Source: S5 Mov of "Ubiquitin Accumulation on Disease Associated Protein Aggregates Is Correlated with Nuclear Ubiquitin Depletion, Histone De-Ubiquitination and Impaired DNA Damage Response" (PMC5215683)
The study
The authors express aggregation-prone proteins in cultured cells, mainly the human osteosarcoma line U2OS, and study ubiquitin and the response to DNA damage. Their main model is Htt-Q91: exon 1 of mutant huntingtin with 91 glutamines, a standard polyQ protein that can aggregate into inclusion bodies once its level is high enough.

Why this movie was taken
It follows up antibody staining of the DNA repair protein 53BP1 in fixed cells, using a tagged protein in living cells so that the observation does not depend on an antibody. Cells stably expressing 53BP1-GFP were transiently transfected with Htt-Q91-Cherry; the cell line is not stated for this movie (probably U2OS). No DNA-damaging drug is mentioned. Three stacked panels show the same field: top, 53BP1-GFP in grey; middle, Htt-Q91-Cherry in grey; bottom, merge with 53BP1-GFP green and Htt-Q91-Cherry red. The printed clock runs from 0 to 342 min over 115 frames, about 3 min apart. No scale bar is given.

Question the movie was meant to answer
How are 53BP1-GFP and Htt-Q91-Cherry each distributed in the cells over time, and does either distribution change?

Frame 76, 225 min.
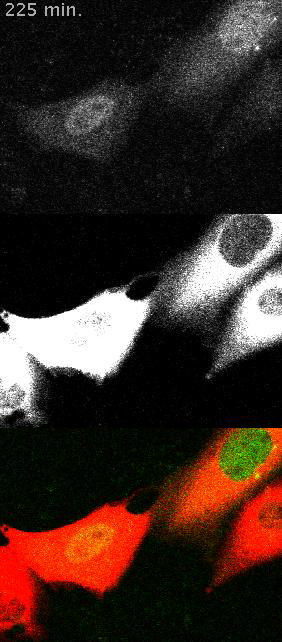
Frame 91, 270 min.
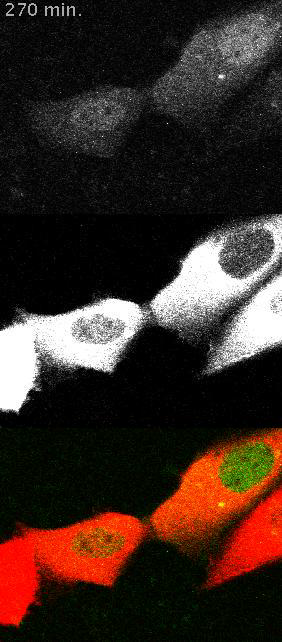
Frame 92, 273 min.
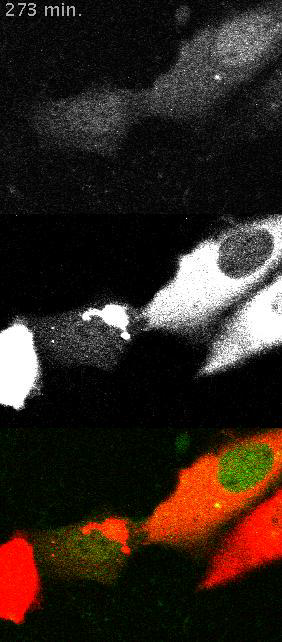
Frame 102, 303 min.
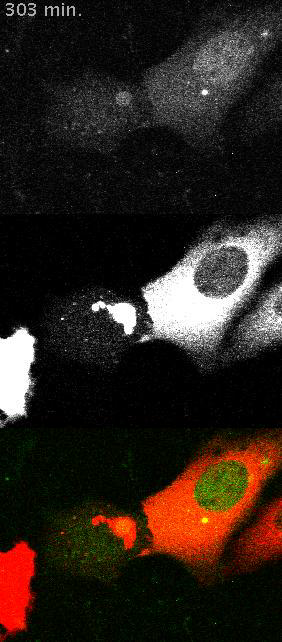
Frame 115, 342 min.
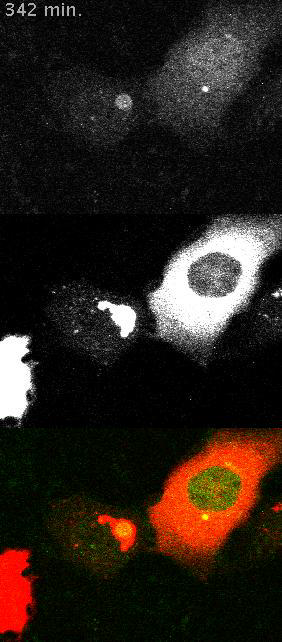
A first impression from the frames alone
The inclusion appears to have two compartments: a round lobe takes up 53BP1-GFP and the equally Cherry-bright arm does not. Seen: the Htt-Q91-Cherry mass is irregular, with an arm and a tail, but the GFP-channel patch is a smooth disc confined to the main lobe. The arm stays nearly unlabelled for about an hour. Bleed-through from a uniform aggregate should follow the whole mass. Inference: the lobe may be a separate material, such as a porous or condensate-like sphere that accepts clients, with a denser fibrillar arm attached. A thicker lobe could also give this pattern, and Cherry saturation hides the true density difference. The background predicts inclusions but not a subdivided one.

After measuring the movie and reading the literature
Repair protein gathers in inclusion's round part
In the one cell where it could be followed, tagged repair protein 53BP1 built up in a round ball inside an irregular mutant huntingtin clump and much less in the attached arm and tail, but dye bleed-through from a denser ball was not ruled out.

The tests that would settle this could not be run: Cherry is clipped, and there is no z-stack, Cherry-only cell, free-GFP control or FRAP. The 53BP1 observation rests on one inclusion in one cell.

What is seen is clear. When soluble Htt-Q91-Cherry collapses between frames 91 and 92, it leaves an irregular mass with a curved arm and lower tail. The green signal is a smooth disc in the main lobe. From frame 95 to 115 the disc rises from 85 to 134 grey levels; arm and tail stay between 31 and 59, and adjoining nucleus and cytoplasm fall from 48 to 33. The disc's excess over its Cherry-bright shell grows 2.6-fold. The disc is compact (solidity 0.96) inside a mass of solidity 0.73, and contrast persists at matched distance from the Cherry edge. Arm and tail are weakly labelled, ending 13 and 23 levels above their surroundings.

Two other Htt-Q91 movies, one inclusion each, also show a round body in a larger Cherry mass. In S3 it starts darker than its surround in YFP-ubiquitin, then fills strongly. In S6 it excludes leaking NLS-YFP. I infer a dense round core that binds some clients. Several results pull the other way: S5 shows no dark phase, S3 labelling later broadens and reaches outer spots, and the S6 body brightens slightly at the end. That the three bodies are one kind of structure is therefore untested.

The reader's two compartments are supported as description. Its porous or liquid-like lobe is untested here, and S6 points against it. The main rival is bleed-through from a denser sphere. Later growth and YFP-dark bodies elsewhere argue against it, but contrast present at once fits it, and the neighbouring cell's 14 over 10 is weak evidence because inclusions can be far brighter.

The paper says only that 53BP1-GFP accumulates on the aggregate. Fig 6 shows disc and arm without comment, and its 19 h labelling suggests 10-min frames, so 'about an hour' may be nearly four.

Core-and-shell inclusions are published (nearest; also 39), although GFP-tagged ones lacked the shell in a check. Uneven placement of clients is also known. What remains new is one example with 53BP1-GFP: a new case of a known kind.

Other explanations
1. Cherry bleed-through from a denser or thicker sphere: about 22%. FOR: clipping; disc present at once at frame 92; a dense sphere would give a disc; later compaction or new synthesis could make it grow. AGAINST: growth after the diffuse Cherry pool has collapsed; S3 core starts dark and S6 body stays dark in the YFP channel, though with other fluorophores and settings. The neighbouring clipped-Cherry cell reads only 14 over 10, but an inclusion can be many times brighter, so this is weak evidence. Missing test: Cherry-only cell.
2. Thicker lobe, uniform 53BP1 binding: about 10%. FOR: no z-stack. AGAINST: flat-topped disc with its edge inside the Cherry mass; contrast kept at matched lateral depth. Lateral depth is not axial depth.
3. Porous or liquid-like lobe admitting clients passively (the reader's): about 6%. AGAINST: disc exceeds neighbouring nucleus and cytoplasm; S6 YFP excluded from a round body; in published cells early inclusions are immobile and antibody-impervious. No FRAP here.
4. Nuclear bleb, micronucleus or vesicle: about 2%. AGAINST: moves with the mass and brightens while the nucleus dims. No DNA or membrane label.

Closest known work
Nearest: PMC8589980 (passages read), dense core and fibrillar shell in tag-free Httex1-72Q cytoplasmic inclusions by EM. Against transfer here: GFP-tagged inclusions in that paper lacked core and shell, and ours is Cherry-tagged.
PMC11329780 (passages read): polyQ74 aggregates in U2OS with dense cores and protruding fibrils; no client confined to the core.
PMC5780509 (passages read): endogenous and TAMRA ubiquitin in core and periphery, GFP-ubiquitin in an irreversible ring; opposite to a filled core.
PMC7394408 (passages read): client-specific core or shell placement; Ltn1 and Hspb1 at the outer shell, Rack1 even; inclusions immobile.
PMC5971205 (passages read): liquid-like and solid Htt assemblies, bright growing from the edge of dim. PMC8368079 (passages read): stable core nucleates growth in yeast.
Left as new: the 53BP1-GFP example of a filled round part beside a weakly labelled arm, n=1. Two searches for 53BP1 with polyQ inclusions found no other such report; source refs 7 and 44 were not opened.

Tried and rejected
First mask merged neighbouring cells into 'tail' and 'arm'; redone. Sought unsaturated Cherry in the merge panel: clipped too, disc and arm mostly 240-249. Right-hand cell as bleaching control: segmentation unstable, rough nuclear 119 to 104, not relied on. Looked for an S3-like dark phase in S5: not seen, which counts against a common mechanism. Lateral thinness alone rejected; axial thickness not testable. An earlier wording, 'threefold' growth, is corrected to 2.6-fold over the shell.

